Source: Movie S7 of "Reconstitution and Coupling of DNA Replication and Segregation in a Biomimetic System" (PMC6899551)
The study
The authors rebuild DNA replication (bacteriophage T7 proteins) and DNA segregation (the ParMRC system of plasmid R1) from purified parts, as modules for a minimal synthetic cell. ParM is an actin-like ATPase that polymerises into filaments; ParR is the adaptor that binds the DNA site parC.

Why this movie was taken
It is one of three movies of DNA nanoparticles, which are co-precipitates of replicated DNA and magnesium pyrophosphate, used in place of parC-coated beads. There are no cells. The general assay mixes parC-containing nanoparticles with ParM (5 µM, 30 % Alexa488-labelled), ParR (250 nM), methyl cellulose and ATP (10 mM) on a glass slide; conditions are not restated for this movie. Single panel, widefield fluorescence. Green is Alexa488-ParM, the only channel imaged; DNA and ParR are not shown. Frames are 20 s apart, 24 frames; no clock is printed. Scale bar 20 µm.

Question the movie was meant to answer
How is ParM arranged in the presence of the DNA nanoparticles, and does anything change in its arrangement or position over time?

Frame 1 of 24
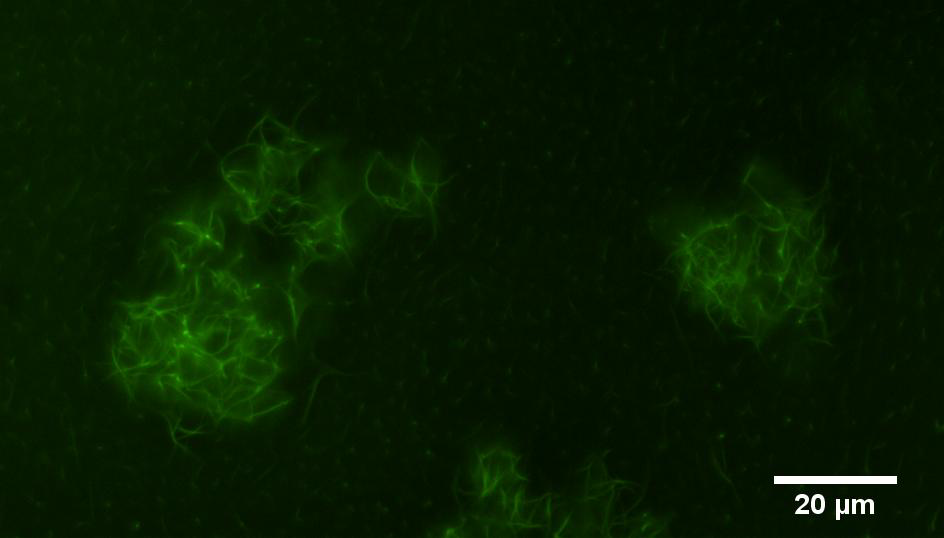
ParM is the motor of the ParMRC system. With ATP it assembles into polar filaments, and in other work unprotected filaments shorten abruptly once hydrolysis reaches their ends [PMC3794156]. ParR bound to parC captures and stabilises one end while letting subunits add there. Antiparallel filaments then pair into a spindle that pushes two plasmids apart as it lengthens. Here the parC cargo is DNA-magnesium pyrophosphate nanoparticles carrying many sites each, and the test is whether they organise ParM, and whether the resulting network remodels or moves.

ParM has already polymerised when filming begins, so the onset of assembly is missed. It is concentrated in separate networks, where curved strands several micrometres long cross, loop and meet at brighter nodes. The largest network extends over roughly 55 µm, with a dense lower part about 30 µm wide and looser meshes above it; its separate neighbour is about 26 µm across. Most strands are probably bundles, since methyl cellulose crowds filaments together. Between networks lie only faint specks and short filaments, as expected if ParM far from parC stays short-lived, though one frame cannot show turnover.

This pattern fits clustered nanoparticles stabilising filaments locally, with some nodes perhaps marking particles. But DNA and ParR are unseen, and nodes could simply be bundle crossings. Crowding-driven aggregation also remains possible. The network is a mesh linking many points, with no obvious single two-ended spindle.

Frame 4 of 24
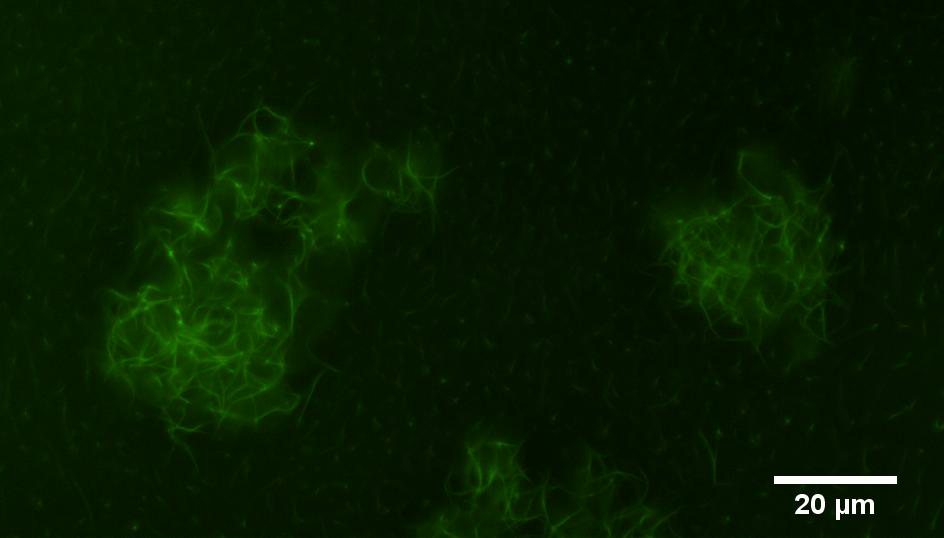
Over this minute the ParM networks keep their overall connections but loosen and spread slightly. The margins of the largest mesh and of its separate neighbour shift outward on opposing sides by about a micrometre, which uniform drift would not produce. Inside the largest mesh the strands bend and rearrange into more rounded arcs, and one at its lower margin extends outward and curls at the tip. Bright nodes persist but are not fixed: they rise by about 1-2 µm, and those on the outer flank also move outward by 1-1.5 µm, taking their strands along.

About a micrometre of the rise is shared by all three networks, while the specks between them keep their positions. The surrounding medium therefore probably carries the networks slowly, on top of their own spreading.

One explanation for the spreading is that ParM bundles are still lengthening, or sliding along each other, between linked points. A strand held at both ends must push its anchors apart or buckle as it grows. Subunit addition is not resolved here, and relaxation of a crowded mesh could look similar. Some strands in the upper part blur as others sharpen, so movement in depth accounts for part of the change. Short filaments between networks show no clear assembly into new networks.

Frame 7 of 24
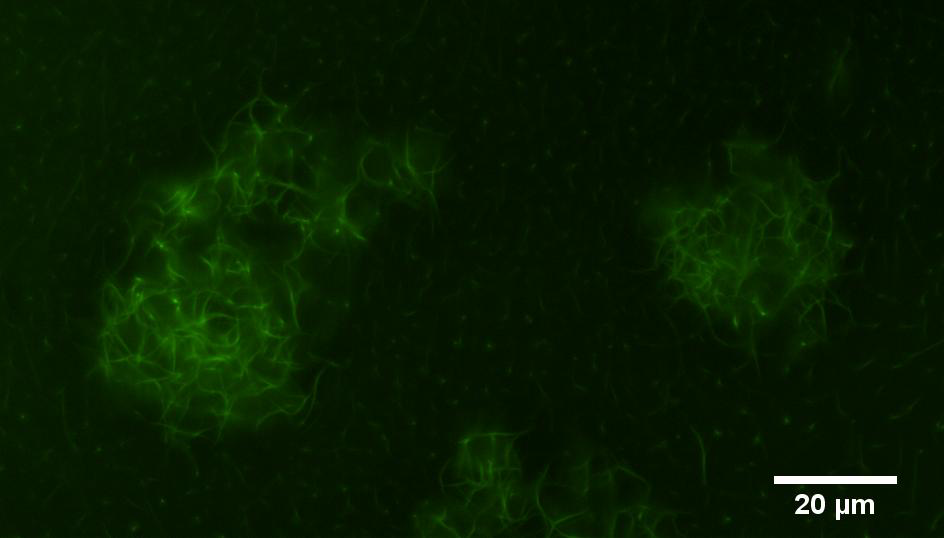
The ParM networks keep expanding, gradually rather than in a burst, and stay in one piece. The separate mesh gains roughly 1.5 µm on each side, its upper and flanking strands reach further out, and the gaps between its strands widen. The largest network also spreads at its flanks and its upper tip, while curved strands inside it reshape around a persistent ring-like loop.

Recognisable nodes along the largest network's outer flank move outward by about 2-3 µm, carrying their attached strands with them. Just under a micrometre of their upward motion is again shared by all three networks. The sideways part, and the opposite movement of the two sides of each mesh, are not shared and show real expansion. That fits a network in which growing or sliding ParM bundles push cross-linked points apart, a many-armed version of spindle pushing. Passive swelling of the mesh remains possible, and it is unknown whether the nodes carry DNA.

The separate mesh also looks dimmer, probably because its ParM is spread over more area, though bleaching or defocus could contribute. Between networks, ParM remains as short, scattered filaments.

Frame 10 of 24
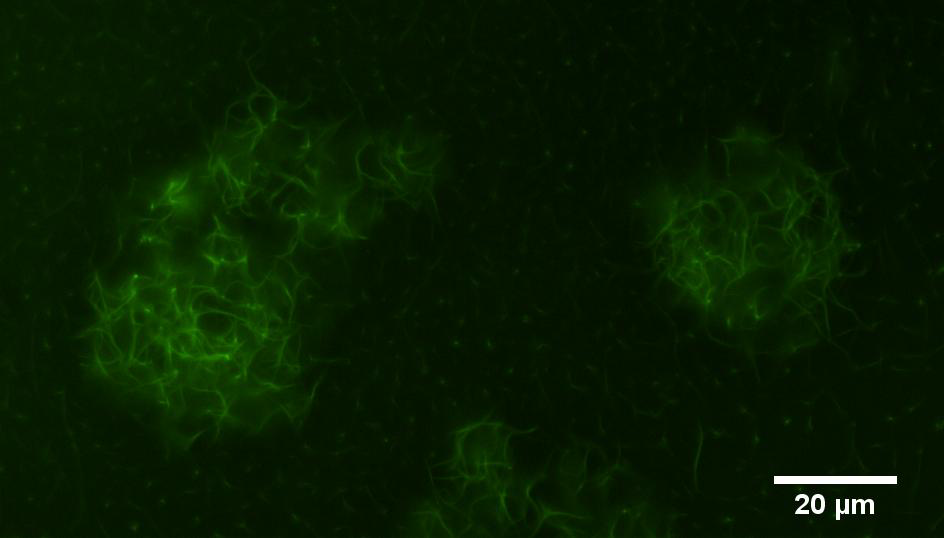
The ParM networks go on expanding while staying connected, and they now hollow out as well as spread. In the largest mesh the left flank and upper tip each reach about 2 µm further out. The ring-like loop inside it opens into a wider oval, bordered by arcs and by a straight bundle just below that persists. In the separate mesh, strands bow around a more open interior. The lowest network's upper edge also advances by roughly 1-2 µm, but up to a micrometre of upward movement is shared by all three networks, so its advance is only partly its own.

Node motion is uneven: a node on the largest mesh's flank, between its upper and lower parts, moves outward by about 2 µm, while a bright node at the upper left of its dense lower part shifts by less than 1 µm. This suggests locally driven rearrangement, probably ParM bundles lengthening or sliding against variable resistance from cross-links or the surface. Passive relaxation remains possible, and defocus may exaggerate the hollowing. A strand at the lower right margin does not extend further, so growth is not uniform. Scattered filaments still form no new network.

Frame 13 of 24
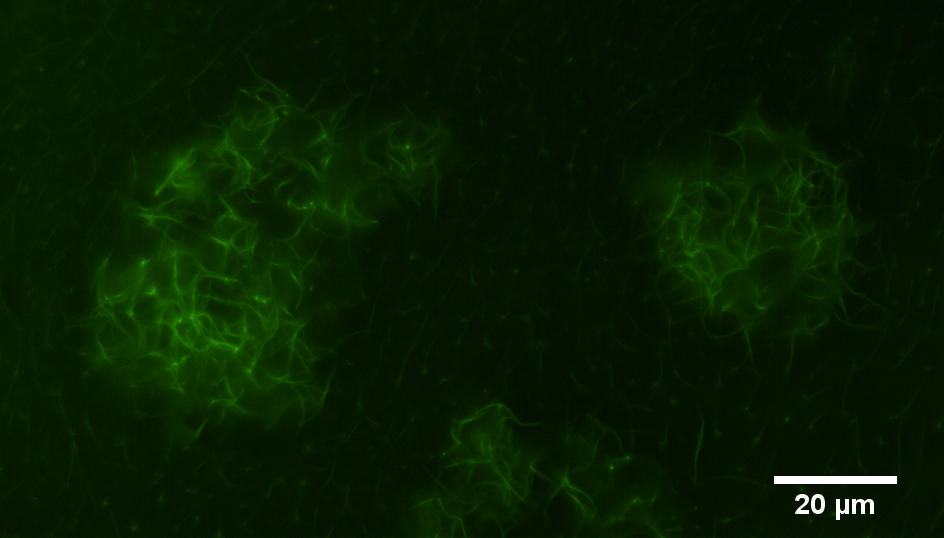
The ParM networks keep remodelling and expanding, but much of their movement is now shared. Within this minute all three are carried upward by about 2-2.5 µm and sideways by roughly 0.5-1 µm, faster than at any earlier time, while the specks between them stay in place and a lone filament moves less than 1 µm. The microscope field is therefore steady, and the medium probably flows past specks held on the glass and drags the meshes along. On top of this the largest mesh still stretches by about 3% in each direction: some upper nodes rise more than 1 µm further than the star-shaped crossing at its base, and its left flank holds its place while the rest moves away from it.

Local reorganisation is clear too. The straight bundle below the oval tilts and splays into several looping strands that still converge on its bright right end, while the oval above becomes flatter and more angular. At the upper left, the bright tuft resolves into a straight, fanned bundle, partly perhaps through refocusing. These changes fit ParM bundles buckling and sliding between cross-linked points, though flow could bend them too. Filaments between networks look longer and lie more along the direction of movement, which flow alignment explains most simply; growth or motion blur could add to it.

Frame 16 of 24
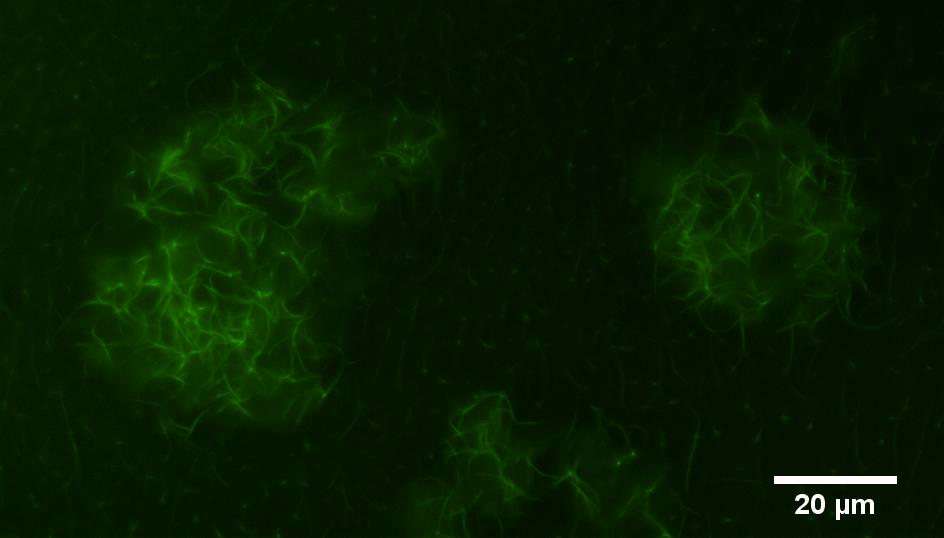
The ParM networks keep reshaping without breaking apart, and the largest still stretches slightly. Shared upward drift continues: the lowest network's upper edge and the separate mesh's upper tip each rise by about 1.5 µm. In the largest mesh, however, upper nodes rise by about 1.5-2 µm and nodes around the oval by only about 1 µm, so their spacing grows by more than drift explains.

Between nodes, ParM strands bend further. Two near the mesh's middle curve into arcs, the fanned bundle at the upper left loses its straight form and becomes forked, and left of the oval several strands now converge into a dense crossing. The looping bundle's bright right end persists. Bundles lengthening or sliding against unevenly yielding cross-links could do this; flow could contribute.

The separate mesh's small upper-right ring is no longer distinct, perhaps through defocus. Filaments between networks look less aligned and more speck-like, which weakens growth as the explanation for their earlier elongated appearance.

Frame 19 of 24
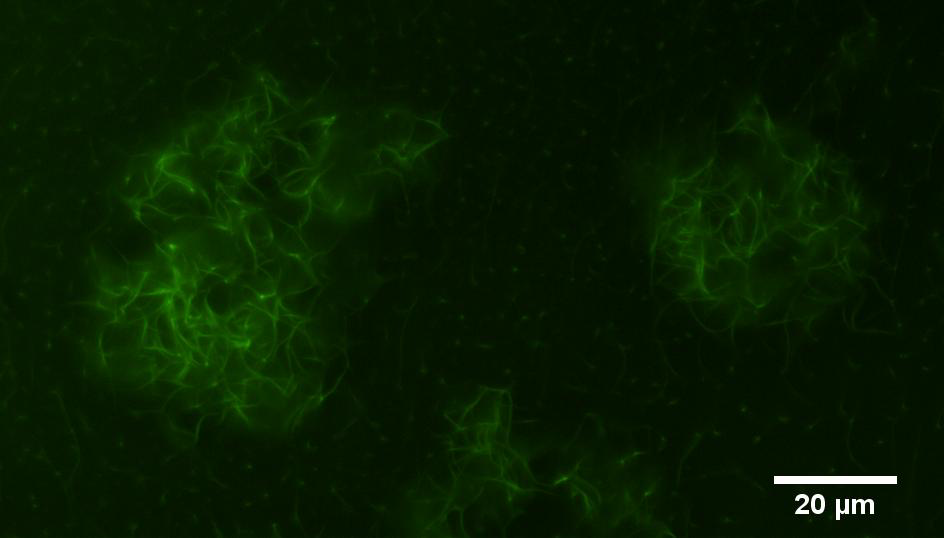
The ParM mesh keeps hollowing out, now most clearly in the dense lower part of the largest network. The oval there opens steadily into a rounded pore roughly 4-5 µm across, as strands that crossed its interior give way to arcs along its rim. The bundles at its left rim gather into steeper, more parallel tracks, while the bright nodes to its right and below stay nearly fixed. ParM therefore seems to be redistributed between junctions rather than carried along whole. Bundles sliding, zippering together or buckling could all do this, and a shift in focus may exaggerate the clearing.

Shared drift has weakened: the upper tip rises by just under 1 µm while lower nodes stay put or sink slightly, so the network still stretches, but only modestly. At its upper left, the forked bundle opens into a hook with a longer curved arm. The separate mesh looks dimmer and its central strands frame a clearer loop, although defocus could contribute. The networks stay connected, with no two-ended spindle emerging.

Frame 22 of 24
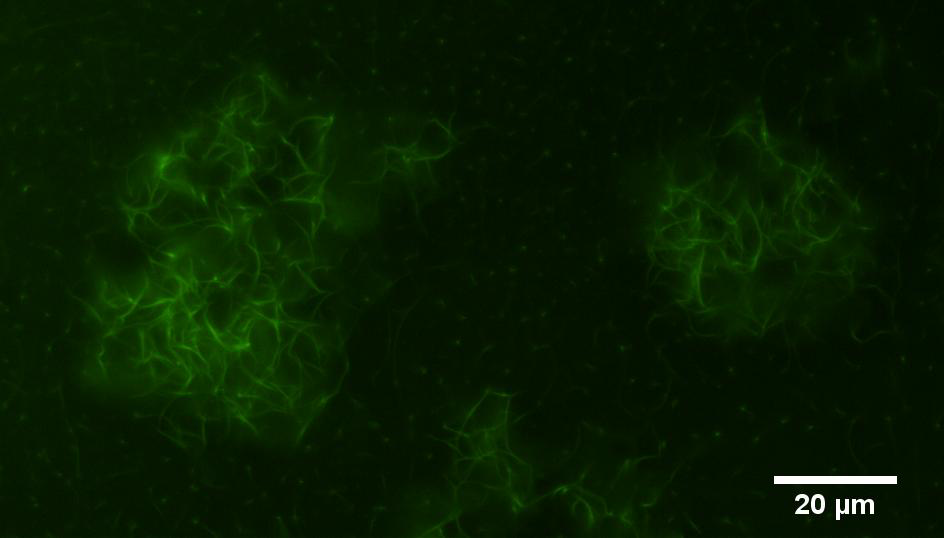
The ParM mesh keeps remodelling between its junctions while the shared movement reverses. In the largest network, a bundle on the pore's lower-left rim progressively bends into a longer arc that meets the persistent bright node at its lower right, so the pore becomes cup-shaped. The steep tracks at its left rim do not last: they loosen into shorter, crossing strands. ParM bundles therefore seem to join and part reversibly, probably by sliding and zippering, though filament turnover is not resolved.

All three networks now sink together by about 1-1.5 µm, while the specks between them stay in place, so the flow that carried them upward has probably turned back. Not every point follows: the largest network's upper tip and the bright node by the pore stay almost fixed, whereas nodes at the upper left of its dense part sink by about 1.5-2 µm, opening the gap to the bundle above. The upper part is thus held back while the lower part is carried, and the largest network still lengthens and widens by 2-3%. The separate mesh mostly sinks as a whole, with little further growth. The hooked bundle at the upper left loses its straight arm and leaves a hazier knot, perhaps partly through defocus. Between networks, ParM still forms only specks and short filaments.

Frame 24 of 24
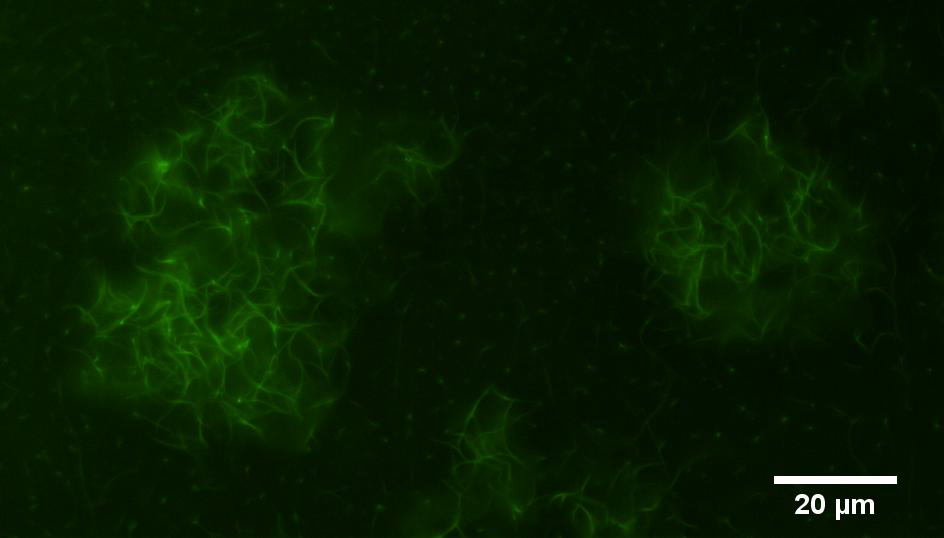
The ParM networks end the movie still remodelling and still connected, with little further expansion in these last 40 s. They continue to sink together by about 0.6-1 µm while the specks stay in place. In the largest network the pore narrows as a bundle on its left swings into a steeper line toward the persistent bright node. Just right of that node, strands bow around a clearer rounded opening. The hollowing in the dense part is therefore local and reversible, not steady. At the upper tip and upper right flank, strands bend into tighter arcs, and the remains of the hooked bundle gather into a compact knot. The long strand at the lower right margin fades, by defocus or by disassembly.

Overall, ParM forms cross-linked networks whose strands bend, join and part while many junctions persist. The spreading fits bundles lengthening or sliding against yielding links; it was fastest early, lasted longest in the largest network and levelled off in its separate neighbour. Entanglement may oppose it. Shared movement, first upward and then back down, is probably imposed by flow rather than made by ParM. No two-ended spindle appears. Whether the junctions hold DNA, and whether filament growth or relaxation drives the spreading, cannot be settled from ParM alone.

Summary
ParM uses ATP to assemble into polar filaments. In other work, ParR on parC stabilises one end, and antiparallel filaments push plasmids apart [PMC3794156]. Here ParM was already in separate meshes of curved, probably bundled strands at the start. Over the first 3 min (frames 1-10) these meshes spread outward on opposing sides and loosened, at roughly 4-8% per minute in each direction. Spreading then slowed: the separate mesh levelled off at about 4-5 min, while the largest kept growing to near the end. Between first and last frames the separate mesh widens from about 26 to 36 µm and the dense part of the largest from about 30 to 41 µm; the largest network's area grows by about 40%. On top of this all networks move together relative to specks that stay in place: slowly upward from the start, fastest at 3-4 min (frames 10-13), then back down from about 6 min (frames 19-24). In that last period bundles bent, joined and parted, opening and narrowing a pore. Lengthening or sliding bundles fit the spreading, but passive swelling is not excluded.

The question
The movie answers partly. ParM is arranged as cross-linked, aster- and loop-containing meshes, with only specks and short filaments between them (frame 1). The arrangement changes: the meshes expand (frames 1, 7 and 13), hollow out and rearrange internally (frames 19-24). Position changes too. Edges moving in opposite directions show real spreading, whereas the shared upward and later downward shift is probably flow of the medium, because the specks do not follow it and a sister movie shows nearly the same shifts at the same frames. The large networks stay connected, and no two-ended spindle appears. The authors label the movie nanoparticle segregation, and one sister movie shows a compact bright core at the centre of its mesh, where their caption describes a larger nanoparticle; no such core is visible here. What this movie cannot show is whether nanoparticles sit at the nodes, whether they move, or whether they cause the pattern, because DNA and ParR are not imaged and no particle-free control is included.

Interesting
First, the centre of the separate mesh dims by about 30% as it spreads, yet the total ParM signal over a fixed area around it does not fall, and around the largest network it rises by about a quarter. That favours ParM being spread out, with perhaps some added, over bleaching as the main cause. Confidence is moderate, since widefield totals depend on background. Confocal stacks with bleaching correction, plus photobleaching recovery, would separate redistribution from recruitment.

Second, bright nodes persist for minutes but do not move alike. While the networks sink (frames 19-22), most nodes follow by 1-2 µm, yet the upper tip and the node beside the pore stay almost fixed. Those points may be anchored, or pushed against the flow by their strands. They could be parC particles under unequal load, or bundle crossings. The motion is fairly certain; its cause is not. Labelled DNA and ParR, with and without parC, would test this, as would a non-hydrolysable ATP analogue or a sealed chamber without flow.

Third, bundles join and part reversibly, so the pore opens and then narrows. This suggests weak lateral contacts, perhaps promoted by methyl cellulose. Confidence is moderate, since strands also move in depth. Varying the methyl cellulose and imaging faster in three dimensions would test whether crowding sets the bundling.

